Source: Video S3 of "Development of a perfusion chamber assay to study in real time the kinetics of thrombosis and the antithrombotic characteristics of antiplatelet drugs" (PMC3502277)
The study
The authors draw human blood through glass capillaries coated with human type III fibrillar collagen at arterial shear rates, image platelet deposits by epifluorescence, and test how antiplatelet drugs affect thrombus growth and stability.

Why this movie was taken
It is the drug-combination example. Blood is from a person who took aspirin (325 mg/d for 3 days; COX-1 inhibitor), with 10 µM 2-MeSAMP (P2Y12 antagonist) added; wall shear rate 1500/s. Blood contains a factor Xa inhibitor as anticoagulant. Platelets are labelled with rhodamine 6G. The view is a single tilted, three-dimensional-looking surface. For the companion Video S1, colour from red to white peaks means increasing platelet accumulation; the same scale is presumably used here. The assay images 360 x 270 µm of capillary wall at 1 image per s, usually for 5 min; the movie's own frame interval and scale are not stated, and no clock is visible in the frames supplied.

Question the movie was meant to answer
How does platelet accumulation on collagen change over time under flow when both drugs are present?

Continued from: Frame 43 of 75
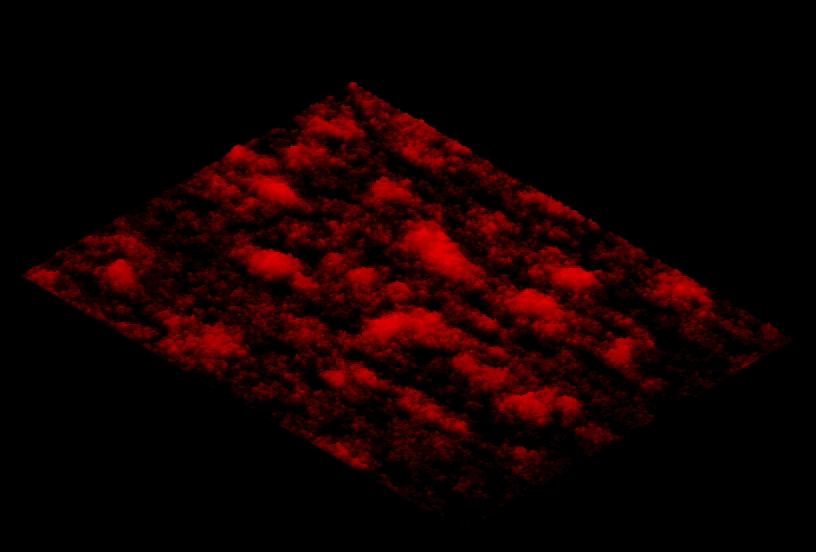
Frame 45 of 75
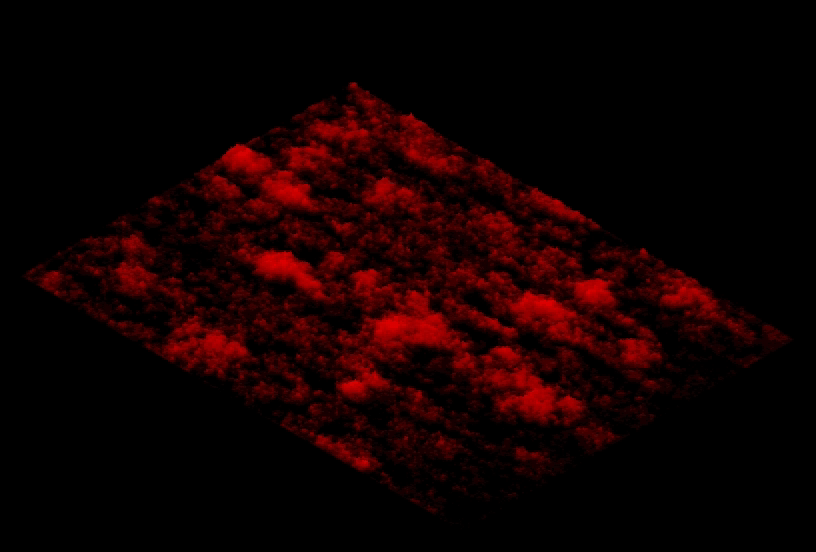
The compact central platelet mound has embolized, the second clear loss of a dominant aggregate. It vanishes in one frame step and stays gone while its neighbours persist, and no comparable mass appears along the flow line, so it was probably carried out of view. Its compaction therefore did not find lasting anchorage, as I suggested in the last note; sliding and piling up again came before failure, as in the marginal aggregate.

Low, textured rhodamine 6G signal covers its footprint, so platelets on the collagen again appear to outlast the mass above them. The weak link is probably αIIbβ3 bonding between platelets, which P2Y12 blockade should weaken, while a taller mound also catches more drag.

A low ridge near one margin thins too, and several aggregates creep downstream. Meanwhile the upstream-border cluster enlarges, through recruitment or more sliding material, and two neighbouring downstream clusters begin to join. Building continues, but the deposit is not retaining its largest aggregates.

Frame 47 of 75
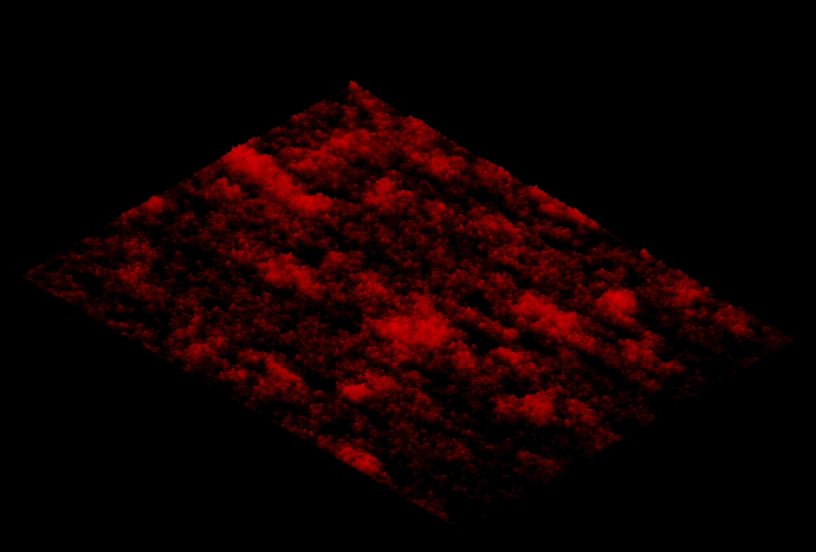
Platelet aggregates are both shedding and rejoining, so the deposit is turning over more than it is building. An elongated aggregate upstream of the middle holds and compacts slightly, then abruptly loses most of its rhodamine 6G brightness while a dimmer remnant of similar shape stays put. This looks like partial embolization, with upper platelets stripped from a retained base. It again points to failure of αIIbβ3 bonds between platelets, which P2Y12 blockade probably weakens, rather than release from collagen.

Near one margin, a broad cluster dims as a new patch appears downstream, probably by sliding or recapture. A downstream aggregate loses its upstream part, and a gap opens between its remaining lobes. Meanwhile, the upstream-border cluster extends until it joins its neighbour in one ridge, even as that neighbour shifts downstream. Creeping material and platelets captured from blood could both fill that gap. The broad arched ridge still holds, showing that anchorage remains uneven.

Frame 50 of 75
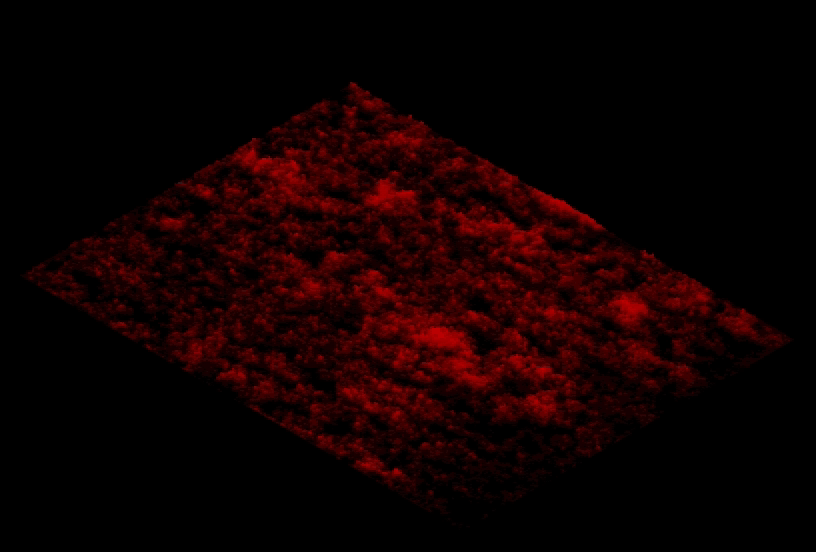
Platelet loss now outpaces rebuilding, and even well-anchored aggregates are failing. The ridge at the upstream border first loses its downstream lobe, then slides downstream and shortens into a bright mound before abruptly losing most of its rhodamine 6G signal, leaving a thin remnant. Its joining in the last note was therefore a brief stage, not consolidation. Once again, sliding and compaction come before embolization.

The broad arched ridge, which had held, creeps downstream and then shrinks to a smaller peak with a trail of platelets on its lee side. A compact cluster nearer the margin disappears in the last step, and a mid-wall aggregate further downstream fades more gradually. Two neighbouring clusters persist, so general dimming cannot explain these losses.

Low signal still covers the emptied sites, suggesting that collagen-bound platelets remain. Weak αIIbβ3 bonding under P2Y12 blockade probably lets the upper layers shear off. The companion movies support this: the untreated one shows no such loss, while the one with P2Y12 blocked shows aggregates creeping and vanishing in the same way. P2Y12 blockade alone therefore seems sufficient for this instability, and what aspirin adds remains open.

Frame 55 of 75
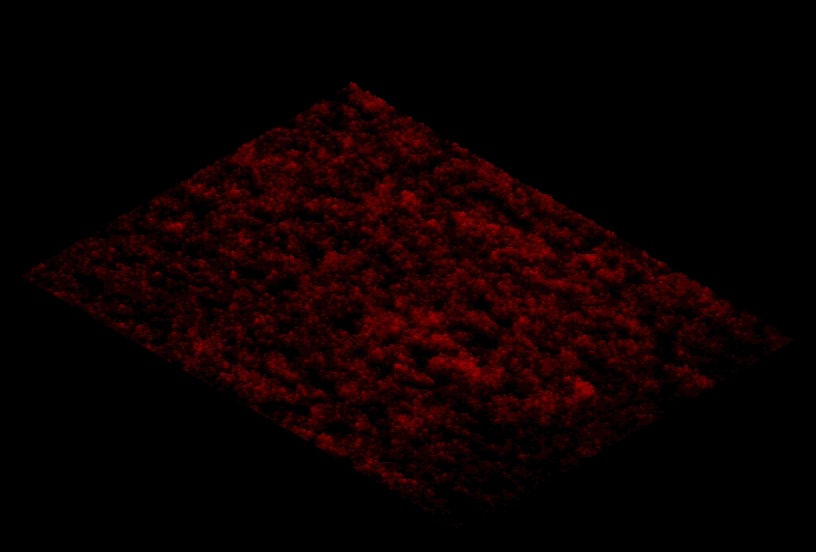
Flow has now stripped most of the raised platelet aggregates, leaving a low, fairly even platelet layer on the collagen. The losses are staggered: a compact cluster near the downstream end vanishes first, the upstream aggregate shrinks over several frames, and a ridge at one margin holds before disappearing in a single step. Separate failures explain this better than uniform dimming, although a modest background fall could contribute. The compact cluster is telling, because it had crept about 90 µm along the wall since frame 41 before it went. An aggregate can thus stay attached while sliding far, so its bonds to the layer beneath probably break and reform rather than lock.

The remaining peak of the former arched ridge creeps downstream while thinning, so its platelets probably shear off in small pieces. Near the downstream border, a broad patch dims as a compact one appears just beyond it and stays, consistent with sliding or recapture.

Finely textured rhodamine 6G signal persists almost everywhere. This strengthens the distinction between durable collagen adhesion, through GPVI and α2β1, and weaker αIIbβ3 bonds between platelets. P2Y12 blockade and absent thromboxane probably also slow replacement, since no emptied site visibly rebuilds a large aggregate.

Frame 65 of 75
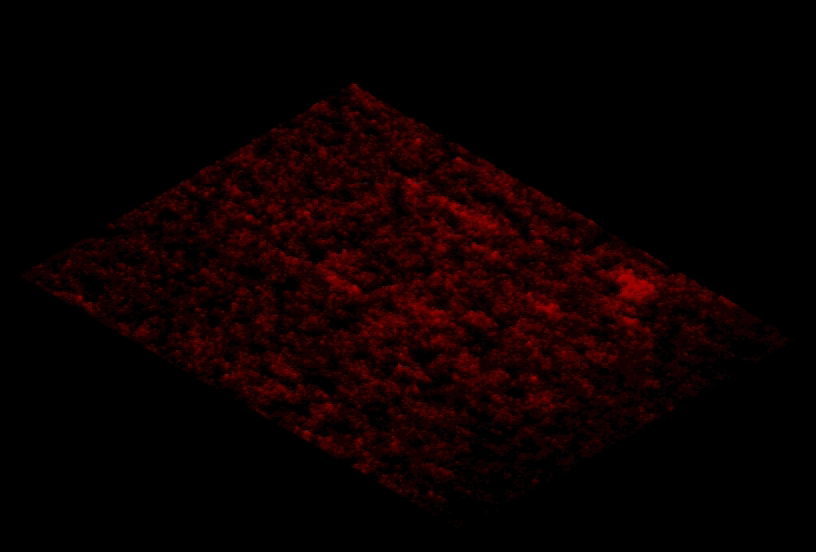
Platelets are beginning to rebuild locally on the low layer left after embolization, so the combined drugs have not exhausted recruitment. Near one margin, a faint patch sharpens into a compact cluster by frame 58, then brightens and widens through frame 65. A second lobe appears on its downstream side by frame 63 and merges with it, while the cluster creeps downstream. The gradual brightening suggests capture from blood, probably through von Willebrand factor, GPIb and residual αIIbβ3 activation; the lobe could instead be sliding material.

Smaller clusters and a short ridge also strengthen mid-wall, more modestly. Meanwhile, the former arched ridge's last peak fades into the layer, and the compact downstream patch I said had stayed is largely gone by frame 57, so its capture was brief.

Collagen-bound platelets thus seem able to seed renewed growth, but the new cluster's creep resembles the yielding that preceded earlier losses, making its anchorage doubtful.

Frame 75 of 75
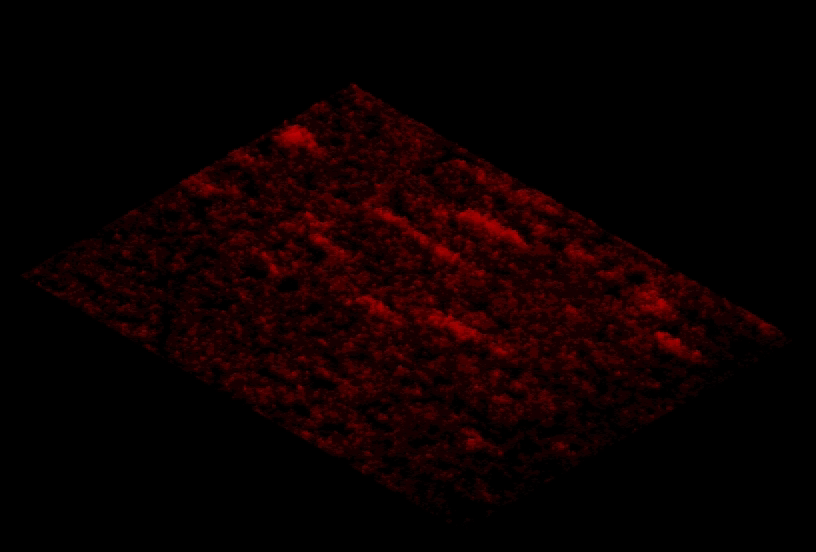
Platelets have entered a second round of building, and it already shows the same instability as the first. Several low patches mid-wall strengthen into ridges along the presumed flow axis, and a cluster at the upstream border appears around frame 68, then brightens and widens while edging downstream. Gradual growth at several sites favours new capture through GPIb–von Willebrand factor and residual αIIbβ3 activation, though material sliding in could feed the border cluster.

The marginal cluster creeps downstream, then dims and breaks up from about frame 72, confirming its doubtful anchorage. Its neighbour lengthens, then compacts and brightens downstream, perhaps catching some of that material. In the sparser half of the wall, a thin ridge forms and collapses to a cluster at its downstream end.

Under both drugs, accumulation thus rises, falls and recovers only slightly, never leaving the low part of the display scale. The untreated companion movie instead climbs steadily into the brighter bands, and the P2Y12-blocked one also rises and falls. Durable collagen adhesion with weak platelet–platelet bonds probably explains the cycle, with P2Y12 blockade the likeliest cause. Aspirin's contribution cannot be separated without an aspirin-only recording, and single movies cannot exclude differences between people.

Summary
Flowing platelets attach to collagen, probably through von Willebrand factor–GPIb and then GPVI and α2β1, and recruit others through αIIbβ3. Aspirin and 2-MeSAMP should remove the thromboxane and P2Y12 signals that strengthen recruitment. No deposit was detectable through frame 12, and the faint sheets before then are probably background. Platelets attached at scattered sites from about frame 13, and fixed sites grew into aggregates elongated along the presumed flow axis from about frame 24. A few were already creeping downstream by frame 33. The brightest marginal aggregate broke away by frame 38 and the compact central mound by frame 44, while total signal peaked near frame 41. By frame 55 almost all raised aggregates had gone, leaving a low platelet layer. Modest rebuilding followed from about frame 58, with renewed creep and breakup by frame 75. Weak platelet–platelet bonds over firmer collagen adhesion probably explain this cycle. Times are frame numbers because the interval is unstated; if 75 frames span the usual 5 min, each is about 4 s.

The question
With both drugs present, platelet accumulation rises, falls and recovers slightly; it is neither abolished nor stably maintained. Adhesion and growth dominate from frame 13 to about 41, overlapping with repeated embolization from 38 to 55. Raised aggregates cover about 30% of the analysed wall at the peak, under 1% by frame 55 and about 3% at frame 75, by one brightness threshold. The untreated companion movie instead rises steadily into the brighter bands of the scale, without measurable creep or abrupt local loss. The P2Y12-blocked companion also creeps, sheds and falls from an early peak, so P2Y12 blockade is probably enough for the instability. The combination ends lower than that movie, but with one recording each, no aspirin-only movie and no shared intensity scale confirmed, added benefit from aspirin is not shown. Elsewhere, P2Y12 blockade reduced thrombi and increased embolization over collagen (PMC2853564), and blocking ADP or thromboxane signalling destabilized preformed aggregates (PMC8745592).

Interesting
1. Aggregates slide while still attached. One crept about 90 µm between frames 41 and 50 before vanishing, and others slid and compacted before they were lost. The P2Y12-blocked companion shows creep too; the untreated one does not. Creep may be an early sign of reversible αIIbβ3 bonding. I am confident of the sequence, less of its cause. Tracking at 1 image per s, with blebbistatin-treated platelets, would separate drag from myosin contraction.

2. A low layer survives embolization, but its coverage does not grow: areas between aggregates have similar signal at frames 37 and 75. Collagen adhesion may be near its limit early, so later change is mostly in platelets stacked above it. Confidence is moderate, since background may contribute. Confocal stacks with P-selectin and activated-αIIbβ3 labels could locate the break and show whether the base is more activated.

3. Large losses cluster between frames 38 and 55, and regrowth is weaker; the P2Y12-blocked companion also has its main wave of losses early. Aggregates may share a critical height, or moving ones may dislodge others; later platelets may also be less responsive. This is speculative. Replicate fields, collision tracking, stepped shear, and fresh blood over the stripped layer could distinguish these explanations.

